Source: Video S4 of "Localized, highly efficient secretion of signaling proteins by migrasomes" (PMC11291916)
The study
Migrasomes are large vesicular structures, about 2 µm across on average, that form on retraction fibres, the thin membrane tethers at the trailing edge of migrating cells. They contain smaller intraluminal vesicles. The authors use cultured L929 cells (a mouse fibroblast line) to ask where these vesicles come from and whether motor proteins are involved.

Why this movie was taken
It belongs to the part on Myosin-5a, an actin-based motor known to carry vesicles. The cells stably express GFP-Myo5a (shown in yellow), the only marker, so brightness reports where Myosin-5a is; membrane and actin are not labelled. No drug treatment is stated. Imaging is grazing incidence structured illumination microscopy (GI-SIM), a fast super-resolution method with about 100 nm resolution. Single panel, one frame every 30 s, printed clock from 00:00:00 to 00:52:00 (HH:MM:SS). Scale bar 5 µm.

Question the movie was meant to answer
How is Myosin-5a distributed in the cell body, at the cell edge and outside it, and does that distribution change over time, and how?

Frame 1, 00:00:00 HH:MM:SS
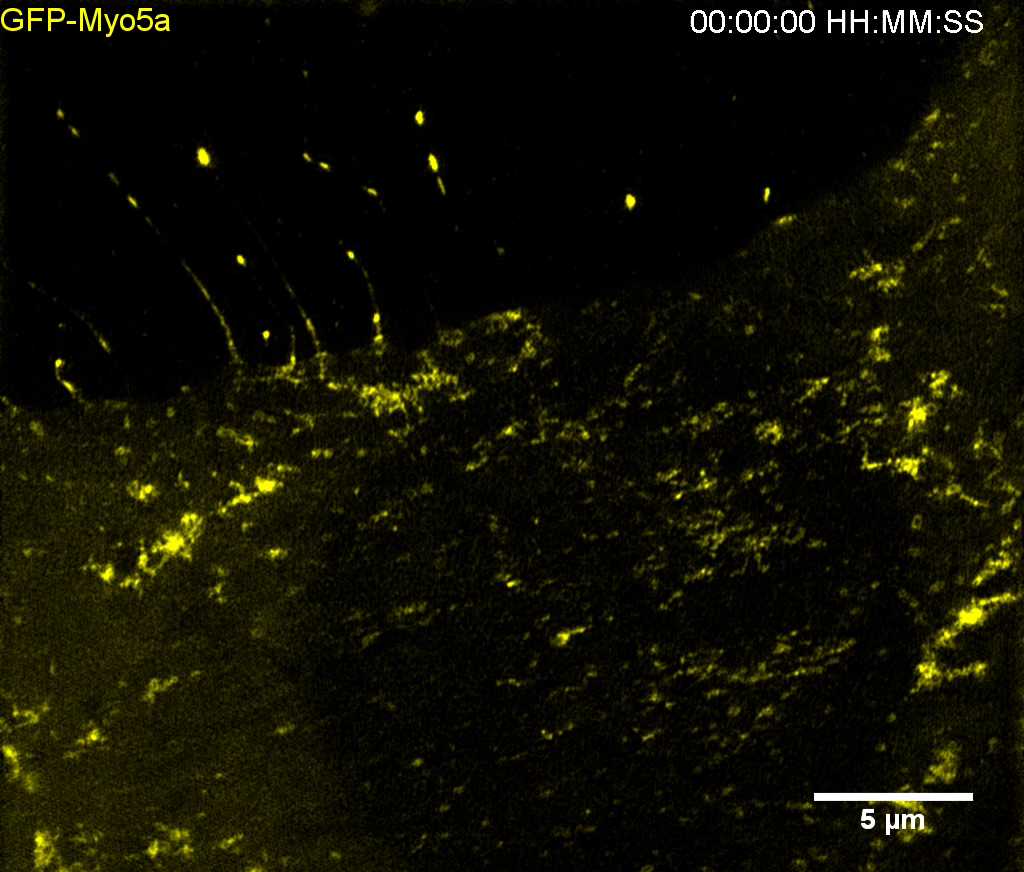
Myosin-5a is a two-headed motor that walks along actin, mostly toward the barbed ends. In other cells it takes vesicles from microtubules and carries or tethers them in the cortical actin. In a migrating fibroblast, the rear leaves actin-containing retraction fibres on which migrasomes swell. The experiment asks whether Myosin-5a is positioned to deliver vesicles there, and whether its distribution shifts as the cell moves.

At the start, Myosin-5a is already in all three places. In the cell body it forms puncta, a few small rings that are probably vesicle outlines, and larger clusters, some strung in lines as if held along actin bundles. A weak haze probably reports unbound motor. It is low in the central area, perhaps because the nucleus or another organelle excludes it there. At the margin, Myosin-5a is concentrated beside the roots of several fibres, as expected if motors gather before entering them. Outside, it runs along thin, gently curved fibres and forms bright isolated foci. These are only about 0.3–0.5 µm across, well below the average migrasome, so they could be nascent migrasomes, vesicles or motor clusters.

The fibres suggest this is a trailing edge, but a single frame cannot show retraction or transport direction.

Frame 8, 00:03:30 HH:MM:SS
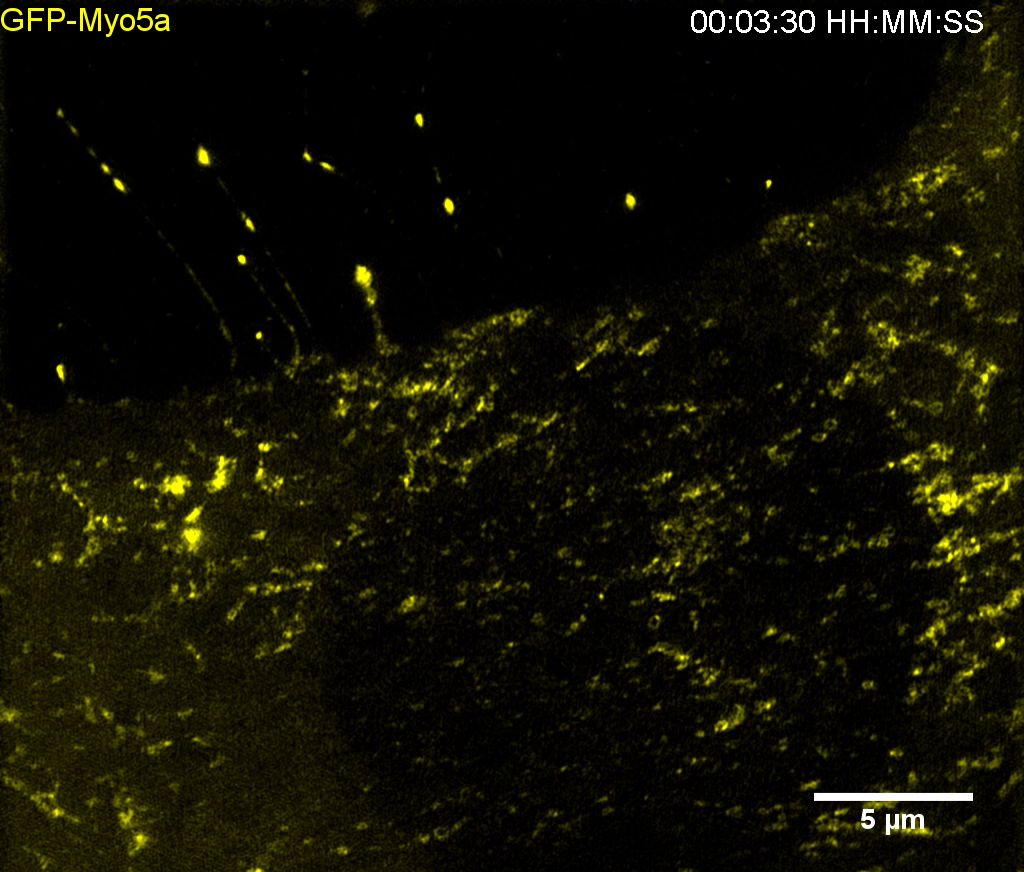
Myosin-5a is being loaded onto the retraction fibres and sorted along them, and on one fibre it builds up at the outer end. There the motor is first strongest near the root, then lines the shaft by about 2 min. The end focus then swells from roughly 0.3 to 0.6 µm, which fits barbed-end-directed delivery from the margin. Between 3:00 and 3:30 this end jumps about 1 µm toward the cell and the shaft shortens, so retraction of the fibre may also be compacting motor into the bulb.

Traffic is not one-way: one focus on the leftmost long fibre shifts outward, while another on a separate fibre drifts about 1.5 µm inward with pauses and a brief reversal. Several isolated foci stay put, probably anchored or without a track.

In the cell body, clusters regroup within each 30 s, suggesting transient tethering rather than fixed stores. The margin barely moves, but the near border of the dim central area shifts about 1 µm away from the left margin, so the cell interior may already be moving ahead of its rear edge.

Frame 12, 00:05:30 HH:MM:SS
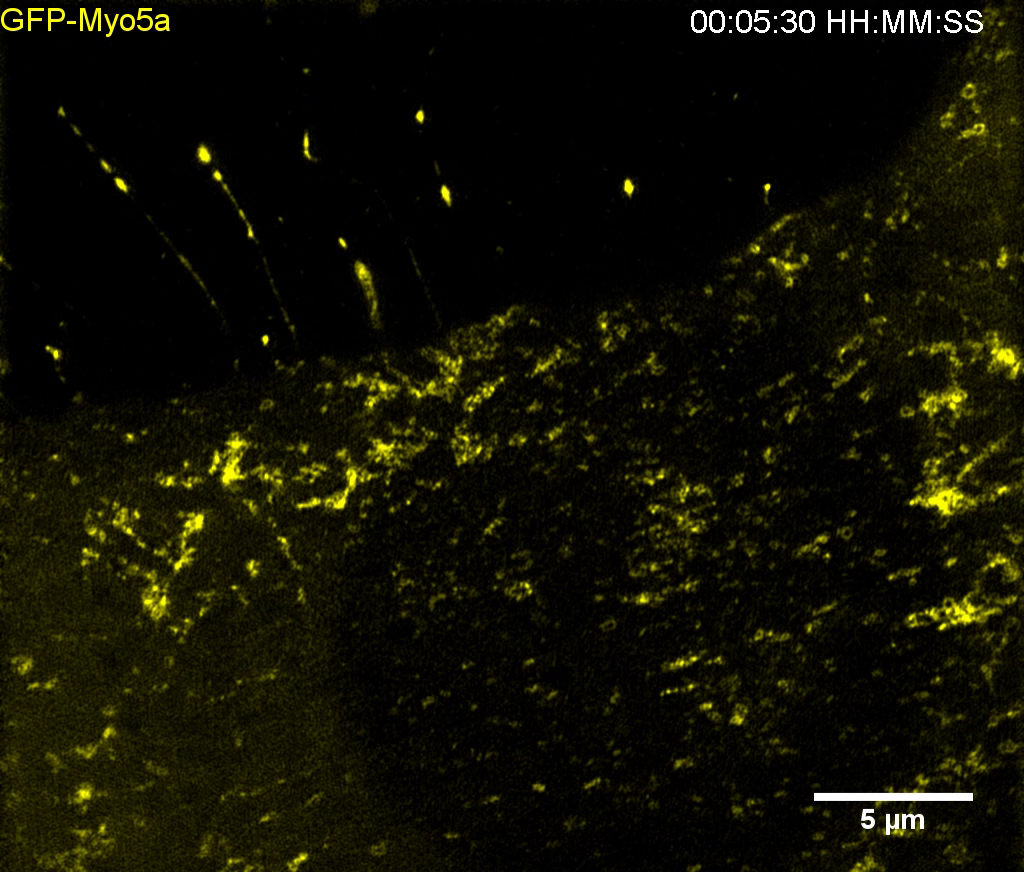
Myosin-5a redistributes along the retraction fibres instead of staying packed at one place. The bulb spreads by 4:00-4:30 into a granular swelling about 2 µm long, while the signal joining it to the margin thins. A thread with a small focus lies beyond it, so the bulb was probably not the fibre's true end. That weakens my retraction-compaction idea and suggests the motor-rich mass slid inward. The swelling could hold several Myosin-5a vesicles in a widened tether, but without a membrane marker it cannot be called a migrasome.

Between 4:30 and 5:00, two neighbouring fibres are replaced by one straighter, beaded line. They probably zipped together, though one may have detached. Myosin-5a also lines another thin fibre more clearly, so loading continues at several sites.

In the cell body, clusters string into chains and break up again within 30-60 s, and rings about 0.4-0.5 µm wide appear near the far margin, probably vesicles carrying the motor. The cell edge hardly moves, so this redistribution does not require substantial migration.

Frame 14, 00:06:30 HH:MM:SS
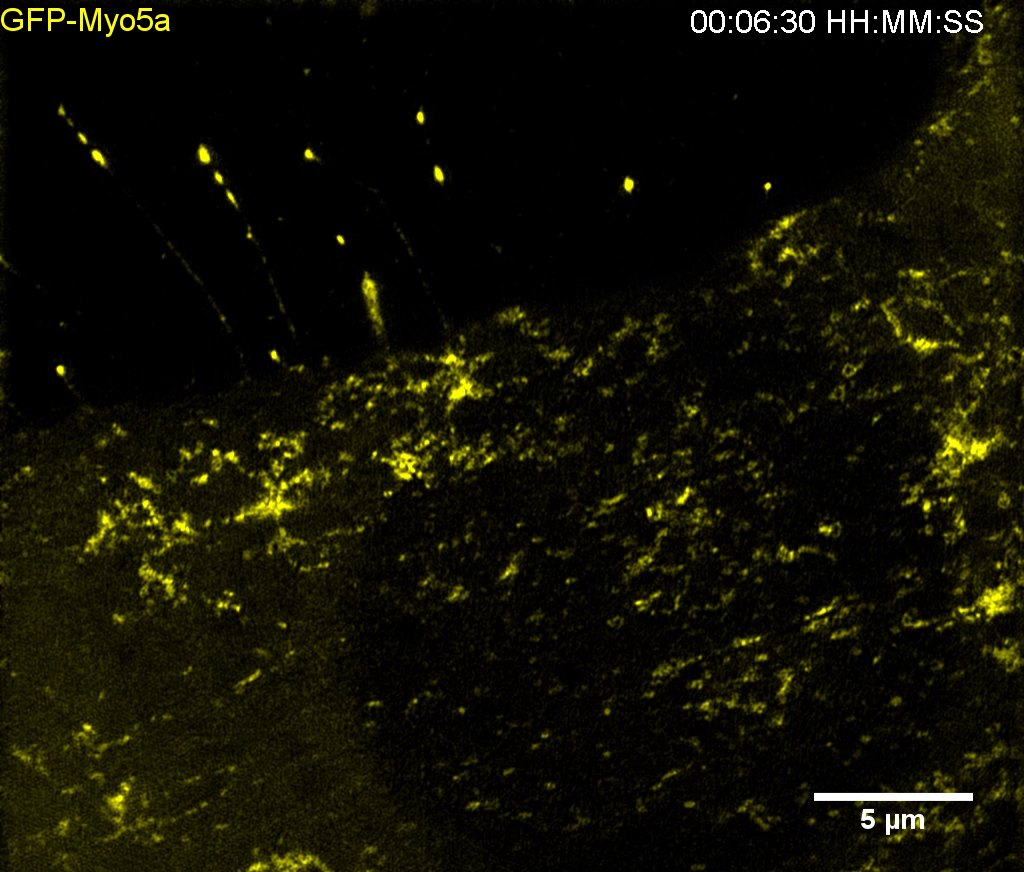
Myosin-5a keeps moving in both directions along the retraction fibres. On the leftmost long fibre, two motor-rich foci travel outward together by about 1 µm in 60 s, keeping their spacing while the fibre's outer end stays put, so motor is moving along the fibre. At about 20 nm/s, this is far slower than single Myosin-5a in vitro (hundreds of nm/s); load, tethering or actin flow could explain that. On another fibre, a focus moves outward about 0.7 µm by 6:00, then pauses.

Two foci near the margin instead move about 0.6 µm cellward, and the long swelling slides slightly the same way, away from the stationary focus beyond it. That supports inward sliding over whole-fibre shortening, although fibre tension could contribute.

In the cell body, vesicle-like clusters join into a column several micrometres long by 6:00, which breaks up by 6:30. Branched, star-like clusters elsewhere are probably Myosin-5a vesicles gathered at actin junctions, but actin is unlabelled.

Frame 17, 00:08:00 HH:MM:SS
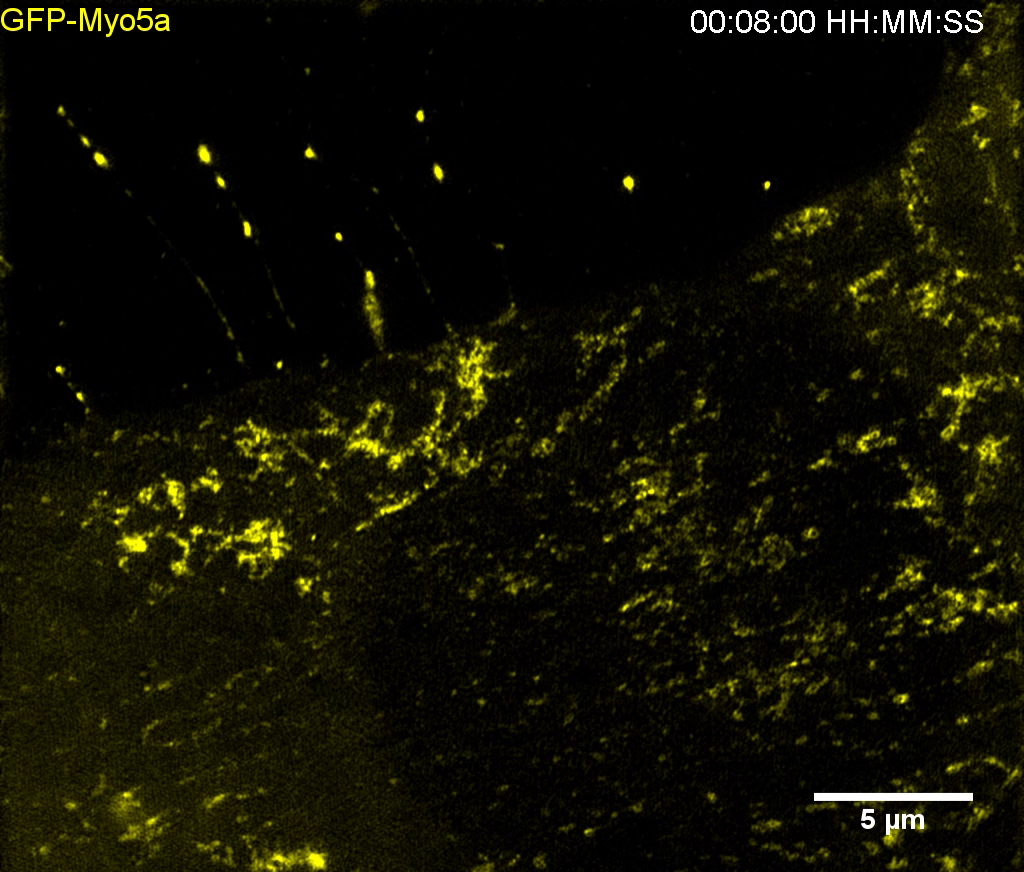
The rear of the cell begins to pull away at the left margin, while Myosin-5a keeps redistributing along individual retraction fibres. The far-left edge draws back about 0.9 µm, against about 0.3 µm or less elsewhere, and the dim central area moves roughly the same distance away from it, so local retraction has started. On the short fibre at the far left, one focus shifts rootward at 7:00 and divides by 7:30: one part stays out, the other follows the withdrawing root. A vesicle group may have separated there.

On the fibre beside the leftmost long one, one focus slides about 1 µm cellward and joins a weaker focus, making one brighter spot by 8:00, while its outer neighbours hardly move. Whole-fibre shortening therefore explains little of this; actin flow, mixed filament polarity or pulled membrane are possible. The outward pair on the leftmost fibre has stalled, yet its lower shaft gains signal, suggesting fresh loading. Myosin-5a also reaches a new fibre root, pointing to a faint outer focus. The long swelling gains a compact focus at its outer tip, probably through local clustering.

In the cell body, the star-like cluster becomes a rod, then compact clumps, while a 3 µm line forms beside the dim area, probably along actin.

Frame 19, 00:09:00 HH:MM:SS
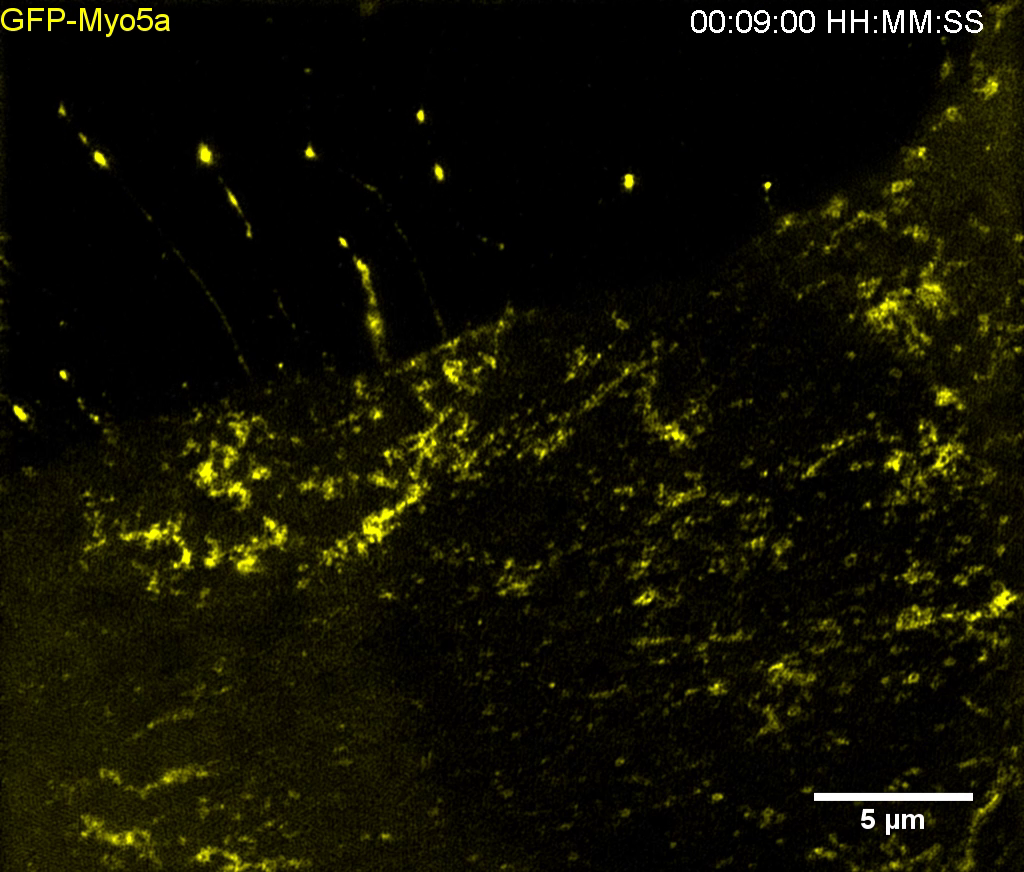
The left margin is now withdrawing visibly, by about 0.5-0.9 µm in one minute, while Myosin-5a re-extends along retraction fibres elsewhere. At the far left, a focus comes into view just outside the withdrawing edge and moves about 0.6 µm cellward in 30 s, so it may be following the membrane rather than walking. The dim central area shifts another 0.7 µm the same way, so this looks like local rear retraction.

The long swelling thins into a streak about 2-3 µm long, its outer tip advancing about 0.5 µm while a bulge remains near the root. The focus beyond it shifts slightly inward, narrowing the gap. Outward vesicle transport could explain this, and it shows that the earlier inward slide was reversible. On the fibre beside the leftmost long one, the two inner foci become one continuous streak by 8:30 while the outermost stays anchored, so motor clusters disperse as well as merge.

The margin column disperses by 8:30, and Myosin-5a instead lines the edge between fibre roots. A neighbouring fibre is more evenly lined, probably by loading, but the root reached at 8:00 shows no lasting entry. One isolated focus gains a faint stalk toward the margin, suggesting it does sit on a fibre.

In the cell body, the line beside the dim area thickens and persists, probably on a stable actin bundle.

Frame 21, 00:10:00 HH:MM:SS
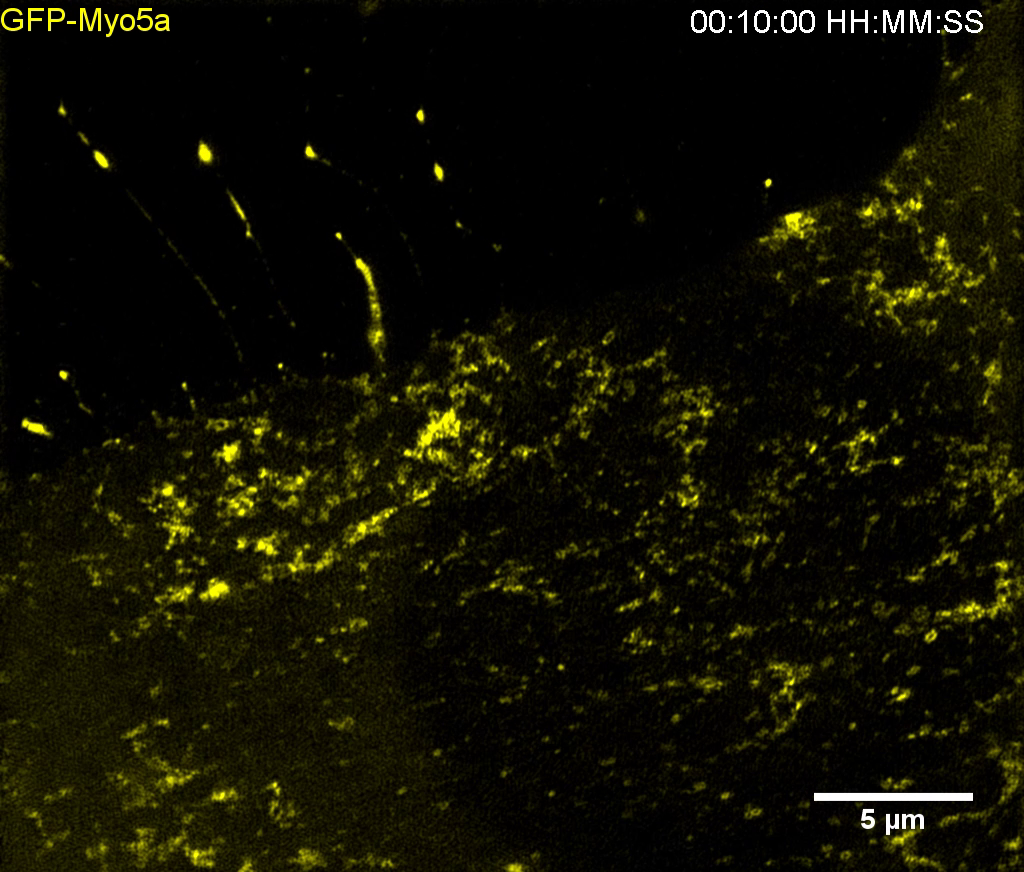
Myosin-5a is spreading along retraction fibres that had looked disconnected, as the left margin goes on withdrawing by about 0.2-0.5 µm. A thin line now joins one apparently isolated focus to a neighbouring curved shaft, while that shaft's lower part fades by 10:00. The fibre beside the leftmost long one becomes lined toward its root. A small stalked focus and puncta stand just outside the left margin, probably left behind or newly loaded as the edge draws back. The long swelling evens into a rod with a thread reaching the focus beyond it, while its inner bulge moves about 0.4 µm rootward, so motor is probably redistributing both ways.

One bright isolated focus, stationary until now, shifts about 0.6 µm cellward by 9:30 and almost vanishes by 10:00. I earlier called such foci anchored, but this one was not permanently so. It may have detached and left the thin illuminated layer, or lost its motor. The far-left focus also continues about 0.6 µm cellward, elongating.

At the margin, Myosin-5a gathers into a dense cluster beside the stalked focus on the opposite side, possibly before loading. In the cell body, another compact cluster forms by 9:30 and persists, while the line beside the dim area thins.

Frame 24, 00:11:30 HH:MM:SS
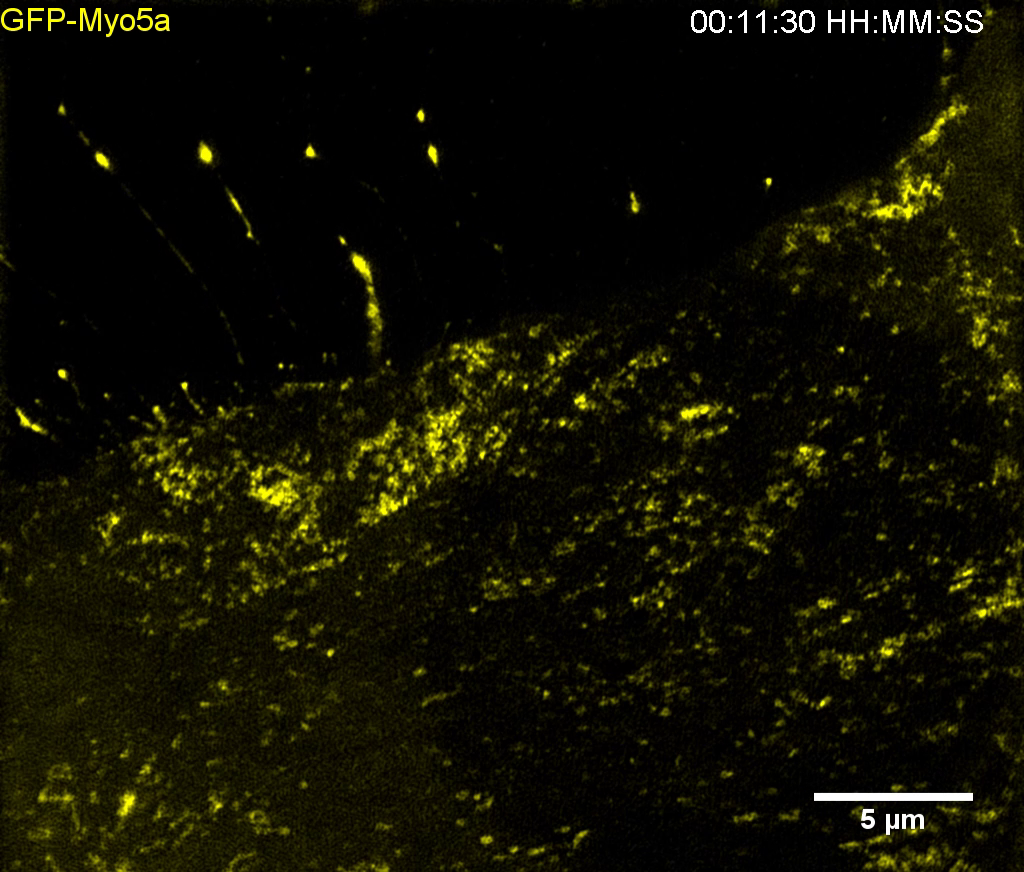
Myosin-5a is moving outward again on some retraction fibres, while the withdrawing left margin leaves a fringe of motor-bearing spikes. That margin has receded by about 2 µm since the start, with only about 0.3 µm added now, and small puncta and short spikes stand along it. Retraction past points where membrane stays attached would expose them, although loading may add motor. The dim central area has moved about 4 µm away from this margin, so the cell interior has clearly shifted.

On the fibre with two bright foci, the inner one advances about 0.6 µm toward the stationary outer one, mostly after 10:30. The long swelling loses its inner bulge and widens near its outer end, so motor has probably shifted outward within a tether of nearly constant length.

The focus that almost vanished at 10:00 returns as a streak by 10:30, rounds up by 11:00 and stretches again, so it had probably not been lost; its fibre may have swung briefly out of the thin illuminated layer.

The dense cluster beside the stalked focus disperses by 10:30 without that focus growing, which weakens my loading idea. Myosin-5a instead gathers along the adjoining margin. In the cell body, the line beside the dim area breaks up and the largest cluster spreads into a granular patch, as expected if vesicles are loosely tethered.

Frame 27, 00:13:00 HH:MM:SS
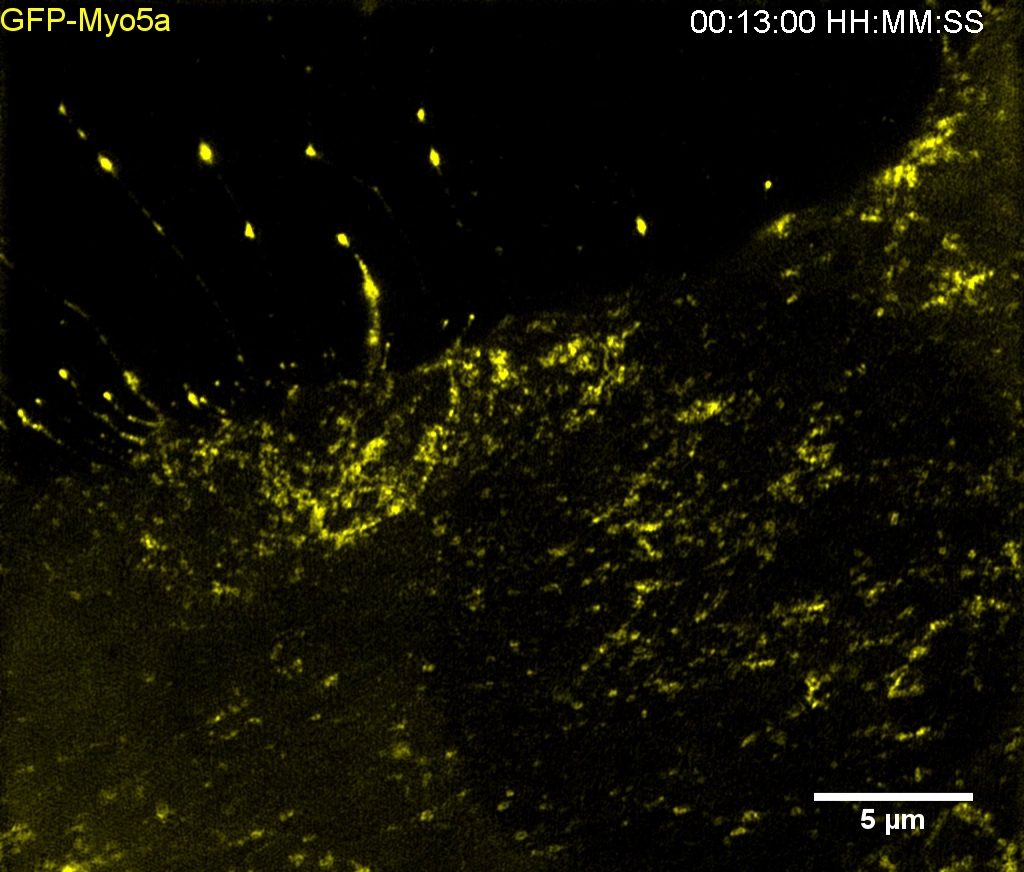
Myosin-5a is lining a set of short retraction fibres that the withdrawn left margin has exposed, where there had been only puncta and short spikes. By 12:30 several curved fibres there are lined, and by 13:00 one carries a bright focus near its root, with faint signal tracing farther out along a longer fibre. The edge itself moves only about 0.1-0.2 µm now, so the filling seen in this interval is more likely loading than further retraction.

Traffic also compacts and splits the cargo already outside. On the fibre beside the leftmost long one, the streak gathers into a single focus at its inner end by 12:00. In the long swelling, the main bulge slides about 0.9 µm rootward, mostly after 12:00, while the stationary focus beyond it brightens, so motor probably moves both ways and not simply outward as at 11:30. The streak-shaped isolated focus rounds up and jumps about 0.7 µm cellward by 13:00.

In the cell body, the clusters near the margin merge, then open into a network with a sharp inner border, probably set by an organelle. A chain now reaches the margin beside a small spike, a possible delivery route along actin.

